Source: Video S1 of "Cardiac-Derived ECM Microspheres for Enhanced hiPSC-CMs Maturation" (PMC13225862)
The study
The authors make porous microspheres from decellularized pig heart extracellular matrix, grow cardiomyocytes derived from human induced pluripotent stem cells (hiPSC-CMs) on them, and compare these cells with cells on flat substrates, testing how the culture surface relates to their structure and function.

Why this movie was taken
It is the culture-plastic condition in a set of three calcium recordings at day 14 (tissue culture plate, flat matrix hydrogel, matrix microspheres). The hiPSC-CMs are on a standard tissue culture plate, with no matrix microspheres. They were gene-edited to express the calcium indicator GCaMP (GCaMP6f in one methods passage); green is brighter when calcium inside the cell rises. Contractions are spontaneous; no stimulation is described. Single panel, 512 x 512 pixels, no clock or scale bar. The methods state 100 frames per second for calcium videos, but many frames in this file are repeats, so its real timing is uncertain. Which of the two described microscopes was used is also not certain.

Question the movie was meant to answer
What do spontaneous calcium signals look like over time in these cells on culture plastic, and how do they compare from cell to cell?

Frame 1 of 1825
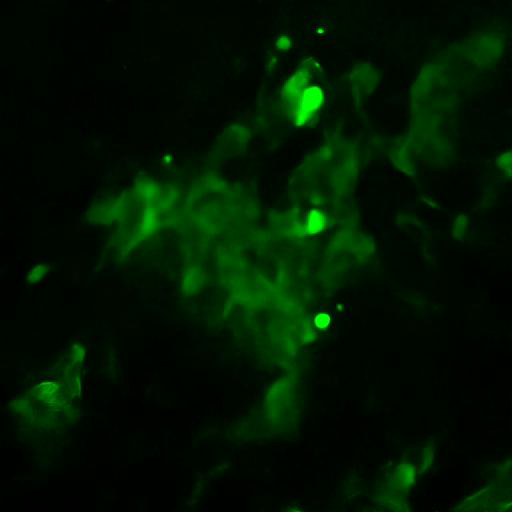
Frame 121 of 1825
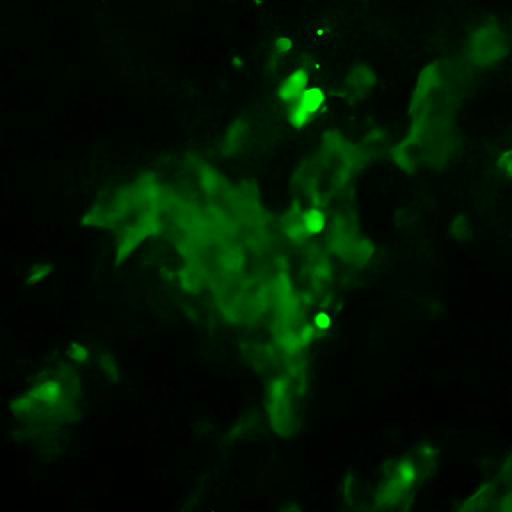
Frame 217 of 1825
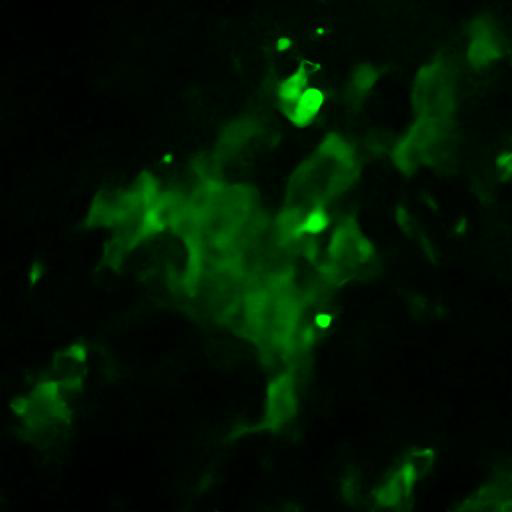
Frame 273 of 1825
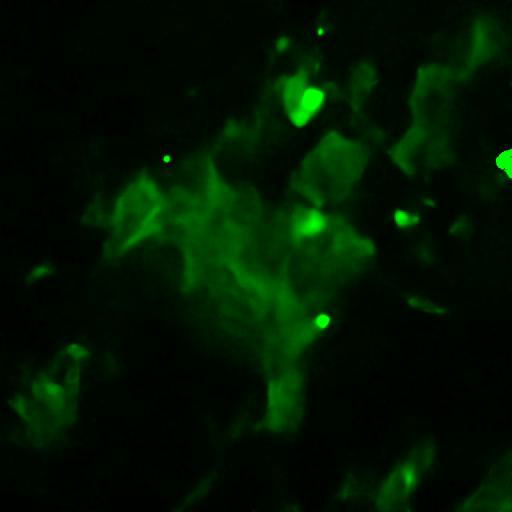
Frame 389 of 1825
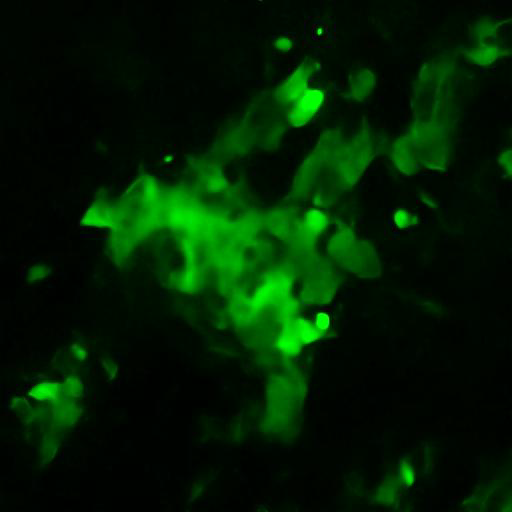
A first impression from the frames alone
A quiet cell starts firing about halfway through the recording. The notes record no clear pulse from this cell before about 925, although its inner neighbour fired throughout. It then flashed around 927, 1191, 1297, 1361, 1505, 1657 and 1773, seven times in the second half and none in the first. It is very bright at 1772. This looks like a cell crossing its firing threshold during imaging. Slow calcium loading, light exposure or injury, or input from a neighbour could each explain it (inference). Seven events could also be a chance cluster from a slow irregular source.

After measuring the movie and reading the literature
A silent cell began flashing midway through recording
In a dish of human stem-cell-derived heart cells, one small isolated cell stayed silent for about a minute and then gave seven strong calcium flashes; one other cell in the same view stopped for about 50 seconds and resumed, so we cannot tell a true switch-on from the end of a long pause.

The observation holds, for one cell in one movie. A small separate cell right of the beating sheet is visible but inactive through the first half of Video S1, then flashes seven times, from frame 925 to 1769. A filter built from its own flashes scores them 0.84-1.14 and nothing earlier above 0.10; the largest single earlier sample scores 0.15. Drift, repeated frames and movement do not explain this.

The cause is untested. The tests that would settle it, a longer recording, a light-dose control and cell-type staining, cannot be run on this file. One cell with seven events cannot separate a switch from a pause.

Of seven units usable by an automatic detector in S1, this is the only one active in one half alone. One other fired four times, stopped for 776 frames (about 52 s), and fired three more times. The remaining five were steady. That single pause-and-return is my main reason to favour intermittent activity (about 50%), and it is also its weakness: one in seven, with differently shaped pulses. A lasting switch (25%), a constant random rate (15%) and light or injury (9%) remain open. These weights are judgement.

Evidence cuts both ways. A steady rhythm like the second half's does not give so long a silence, so some change of state is likely if that rhythm is typical. But a random rate is rejected only at p = 0.03 before allowing for seven units, and not after. Resting brightness shows no rise before onset, which disfavours slow loading; a later small fall is inconsistent between tests. Neighbouring rates do not change, and no timing link was found, with little power. No late starter appeared among 10 usable units in S2 or 2 in S3.

The timing can be recovered. The 60 s culture-plastic trace in Fig. 4C matches this movie's first eleven sheet beats at 14.9 file frames per second. The silence therefore lasted about 62 s, and the published window closes just before the first flash. Neither the text I read nor the supplement mentions the cell.

Dormant, rarely firing and bursting sinoatrial cells, and exits from dormancy under applied current or drugs, are known (nearest; also 33), as are sporadic single-cell oscillations in embryonic heart. What is left as new is one unstimulated example in an hiPSC-CM culture, a modest case of a known kind.

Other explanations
1. Lasting one-way switch from silent to firing (threshold crossing), about 25%. For: abrupt onset and firing for the remaining 900 frames (n = 1 cell, 7 flashes). Against: no approach to threshold is visible in calcium; voltage was not recorded. Slow calcium loading is disfavoured by flat resting signal, but GCaMP is insensitive to small resting changes (established knowledge).
2. One constant low random (Poisson) rate, about 15%. For: chance of no flash in 924 frames at 7/1825 is 0.029; change-point p = 0.034, which becomes about 0.2 over the 7 usable units (1-0.966^7), so it is not rejected after that correction. Against: six later intervals are more even than Poisson usually gives (p = 0.046).
3. Light exposure or injury, about 9%. For: cumulative light rises through the movie and no dose control exists, so a single-cell effect cannot be excluded. Against: no change in rate between halves in the sheet (11, 11), inner cell (22, 20) or bottom-right group (16, 16); no baseline bleaching trend.
4. Input from a neighbour: not supported, not excluded. Phase tests on usable cycles gave p = 0.67 (sheet), 0.87 (inner), 0.15 (bottom-right), 0.27 (right cell). Six or seven events give little power.
5. Artefact (focus, drift, repeated frames, display): under 1%.

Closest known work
Nearest: PMC13174630 (preprint, opened by passages). Sinoatrial cells include dormant, rarely firing and irregular burst-firing cells with pauses; applied current or noise wakes dormant cells and some keep firing afterwards. Same: intermittent firing and leaving dormancy. Differs: primary pacemaker cells, imposed current.
PMC8063038 (opened by passages): dormant guinea-pig sinoatrial cells start firing after beta-adrenergic or cAMP stimulation. Same: silent to firing in one cell. Differs: drug-driven, gradual build-up.
PMC5059139 (opened by passages): sporadic unsynchronised single-cell calcium oscillations, under 3 per minute, in mouse cardiac crescent. Same: sparse independent flashes in immature heart cells. Differs: embryo, 20 s recordings.
PMC8178324 (opened by passages): isolated human ES-derived cardiomyocytes differ widely in beat interval. Differs: seconds-scale intervals; no minute-long silence in the passages read.
PMC3069979 (opened by passages): rhythmic transients in all 96 hiPSC-CMs, recorded from beating cells. Differs: no silent or intermittent cells in the passages read.
Left as new: one unstimulated cell in an hiPSC-CM culture, silent about 62 s and then firing.

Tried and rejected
Weak flashes before 925: none above about 15%. Resting ramp: none. Movement or focus shift: none. Repeated kept frames: none. Locking to other units: not detected, low power. Change near 925 in sheet, inner or bottom-right rates: none.
Fall in resting signal after onset: mixed, not claimed. Pre versus post p = 0.0017 and 0.0019, but p = 0.16 on the lower 60% of samples; it recovers, and a lone control cell dipped too (43.0 to 40.0).
A pooled-interval simulation gave 0, but is uninformative: its longest interval, 776, is below 924.
The first unit scan missed fast units. The second covers 7 of 19 S1 clusters, 10 of 15 in S2 and 2 of 371 in S3. It flagged one S2 unit at (444,244) with 3 then 9 events and a 312-frame gap; the nearby trace in a check has regular beats on a rising baseline, so I read this as a detector miss (inference).

